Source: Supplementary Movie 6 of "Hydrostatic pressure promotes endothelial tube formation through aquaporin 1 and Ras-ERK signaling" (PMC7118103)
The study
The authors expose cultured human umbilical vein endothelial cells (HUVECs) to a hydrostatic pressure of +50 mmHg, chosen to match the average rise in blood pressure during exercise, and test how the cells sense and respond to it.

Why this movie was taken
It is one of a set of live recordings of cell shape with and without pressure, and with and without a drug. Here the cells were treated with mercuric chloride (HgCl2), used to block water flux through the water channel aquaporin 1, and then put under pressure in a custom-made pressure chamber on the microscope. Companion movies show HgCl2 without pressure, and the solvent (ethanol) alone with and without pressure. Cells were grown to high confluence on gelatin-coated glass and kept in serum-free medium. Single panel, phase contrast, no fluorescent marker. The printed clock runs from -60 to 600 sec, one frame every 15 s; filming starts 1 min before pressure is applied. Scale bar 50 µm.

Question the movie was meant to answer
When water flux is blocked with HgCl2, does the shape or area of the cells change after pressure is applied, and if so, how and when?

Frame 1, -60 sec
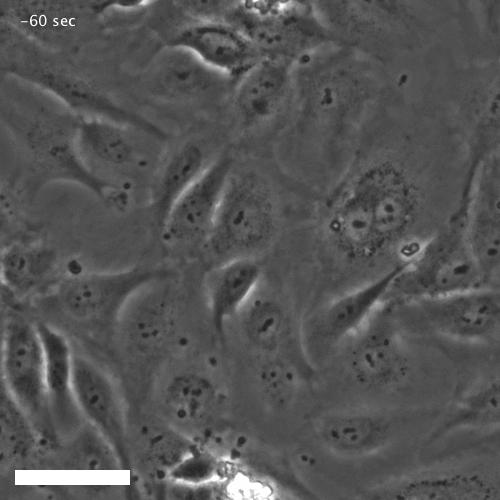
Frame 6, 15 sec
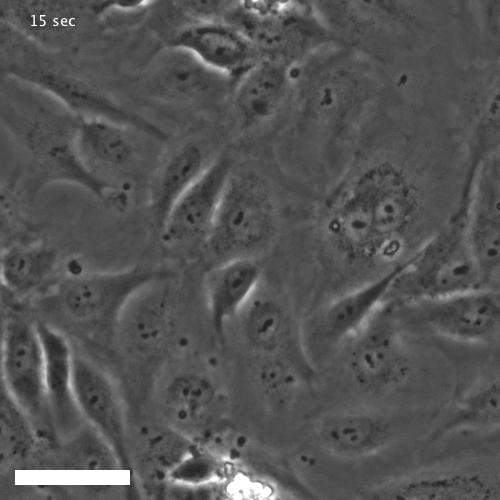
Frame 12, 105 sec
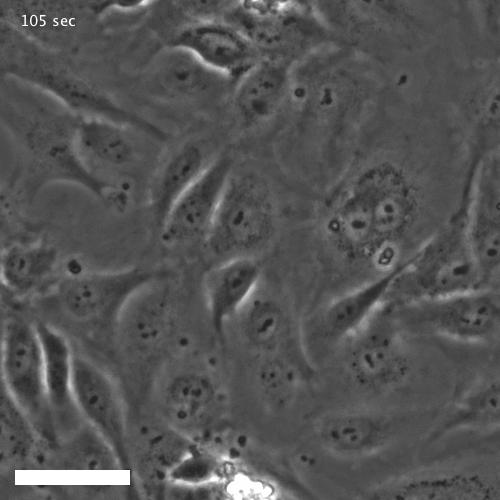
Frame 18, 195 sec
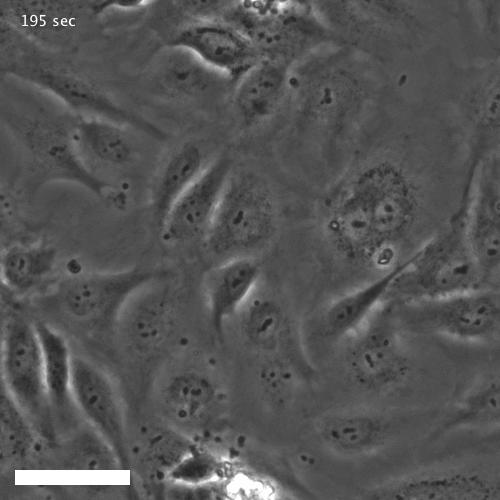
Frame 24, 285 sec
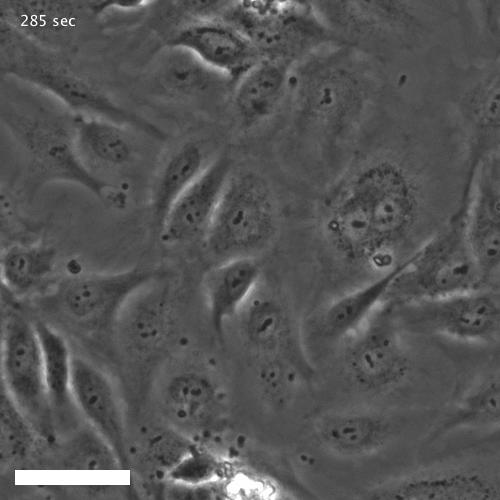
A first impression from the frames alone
The cells are already near-motionless under HgCl2 before pressure is applied, as if broadly arrested and not only lacking a pressure response. Seen: spindle tips, margins and nucleoli hold position from -60 to 600 s. The notes measured a median shift of about 0.3 µm after pressure, equal to HgCl2 without pressure and far below about 1.7 µm in solvent with or without pressure. Known: HgCl2 attacks many protein thiols and is a classical histological fixative ingredient. Inference: the drug may have poisoned ATP supply, actin turnover or motors, or partly fixed the cells. Absence of contraction would then say little about aquaporin 1. One movie per condition limits this.

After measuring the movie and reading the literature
Mercury-treated vessel cells already still before pressure
In both movies with mercuric chloride, human vessel-lining cells hardly move even without pressure, three to six times less than in the four movies without it during the minute before pressure, so their failure to contract cannot by itself be credited to a blocked water channel.

Cultured endothelial sheets are never quite still: margins ruffle, lamellae creep and junctions shift within minutes. In the four movies without mercury this is plain, and one solvent-treated cell even divides. In the two mercury movies it is nearly gone, including in the minute before pressure.

What would settle the cause cannot be run here: filming across mercury addition, wash-out with a thiol reducer, thrombin challenge, ATP and viability, AQP1 knockdown. The cause is inferred.

In the pre-pressure minute 9 of 125 and 11 of 132 patches move more than 0.15 µm with mercury, against 64 of 115 to 115 of 139 without. Median shifts are 0.05-0.06 against 0.17-0.31 µm, and over ten minutes 0.23-0.25 against 1.06-1.84 µm. Registered image change agrees. The tracker reads synthetic warps slightly low, the noise floor is 0.012 µm, and lower contrast does not alter the result. Mercury cells are not perfectly still: a small creep remains.

Pressure onset deforms sheets without mercury by about twice their usual step; with mercury the step is no larger than unprovoked ones. Missing contraction in this field is therefore one part of a wider quiet.

Stillness in 2 of 2 mercury fields and 0 of 4 others points to the drug, but each condition is one field. Mercury binds many thiols (established), and basal MEK phosphorylation is lowered by it without pressure. Broad, partly off-target arrest is the best reading. Against it: basal ERK phosphorylation is not significantly lowered, and hand-outlined mercury cells in Supplementary Fig. 14 vary in area as much as solvent cells, which may be outlining error or real motion in other fields. Retained dye argues against gross lysis. AQP1 block alone is not excluded: an AQP1 inhibitor slows endothelial wound closure, although AQP1 loss speeds macrophages.

The paper reports no contraction under mercury and reads it as blocked water efflux. Its area plot is near flat in moving solvent cells as well, so it cannot reveal the stillness. The Discussion grants that inhibitors have side effects. I found no AQP1 knockdown, and Supplementary Fig. 13 has none.

That mercurials are toxic aquaporin blockers is known, and HgCl2 has been seen to reduce filopodia. What is left is a specific instance: the published control movies show cells already still before pressure. This weakens one support for the AQP1 step; it does not show that AQP1 is uninvolved.

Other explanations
1) AQP1 block alone stills the cells. For: AQP1 is a target; bacopaside II, an AQP1 inhibitor, slows endothelial wound closure dose-dependently (PMC5877514). Against: that assay is migration over hours, partly at doses that cut viability; in macrophages Aqp1 loss or 1 µM HgCl2 raises motility. Not tested here; 0.2.
2) Field, batch, density or temperature difference. For: one field each, M1 slower than M3, and motion falls with time in the movies without Hg. Against: both Hg fields agree (0.232, 0.254 µm) at about a quarter of the slowest other field; a thermostatic chamber was used. 0.15.
3) Imaging artefact (contrast, frozen frames, steadier stage). Against: degraded-contrast test, non-zero frame differences, a moving particle in M6, drift removed; M1 with only 2 px drift still moves 1.06 µm. For: the larger-drift movies M2-M4 may keep some residual error. 0.03.
4) Fixation or death, a subset of the main explanation. For: stillness. Against: dye retained, cells stay spread without rounding, small residual creep. 0.1.

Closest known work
Nearest opened: PMC3616121 (passages): HgCl2 10 and 100 µM for 30 min reduces filopodia in AQP9-expressing HEK-293 cells, read as AQP9 block. Same: less protrusion after short HgCl2. Different: cell type, channel, one feature at a fixed time; not whole-sheet stillness before a pressure test.
PMC10340331 (passages): mercurials widely used on aquaporins 'despite their toxicity'; offers thiol reagents reversible by DTT. Same concern, no cell motion.
PMC4342038 (passages): 1 µM HgCl2, like Aqp1 loss, raises macrophage motility; opposite direction, lower dose, other cell.
PMC5877514 (passages): AQP1 inhibitor slows endothelial wound closure; hours, no mercury.
PMC11673208 (passages): HUVEC with 1-20 µM HgCl2 for 24 h; adhesion.
PMC6515555 (abstract only): other AQP1 inhibitors reduce endothelial tube formation.
PMC7118103 (opened): source.
Left as new: the measured pre-pressure stillness in these two HUVEC fields and what it does to this control. Nine searches, open-access titles and abstracts only.

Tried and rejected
Local divergence as a stand-in for area: rejected, it missed the published contraction. Raw frame difference: dominated by noise and drift. Low contrast, frozen frames and stage drift as causes: rejected. Patches >1 µm in M6: a loose particle. A pressure response in M6 at frame 5->6: too small to separate from unprovoked steps in M5 and M6.

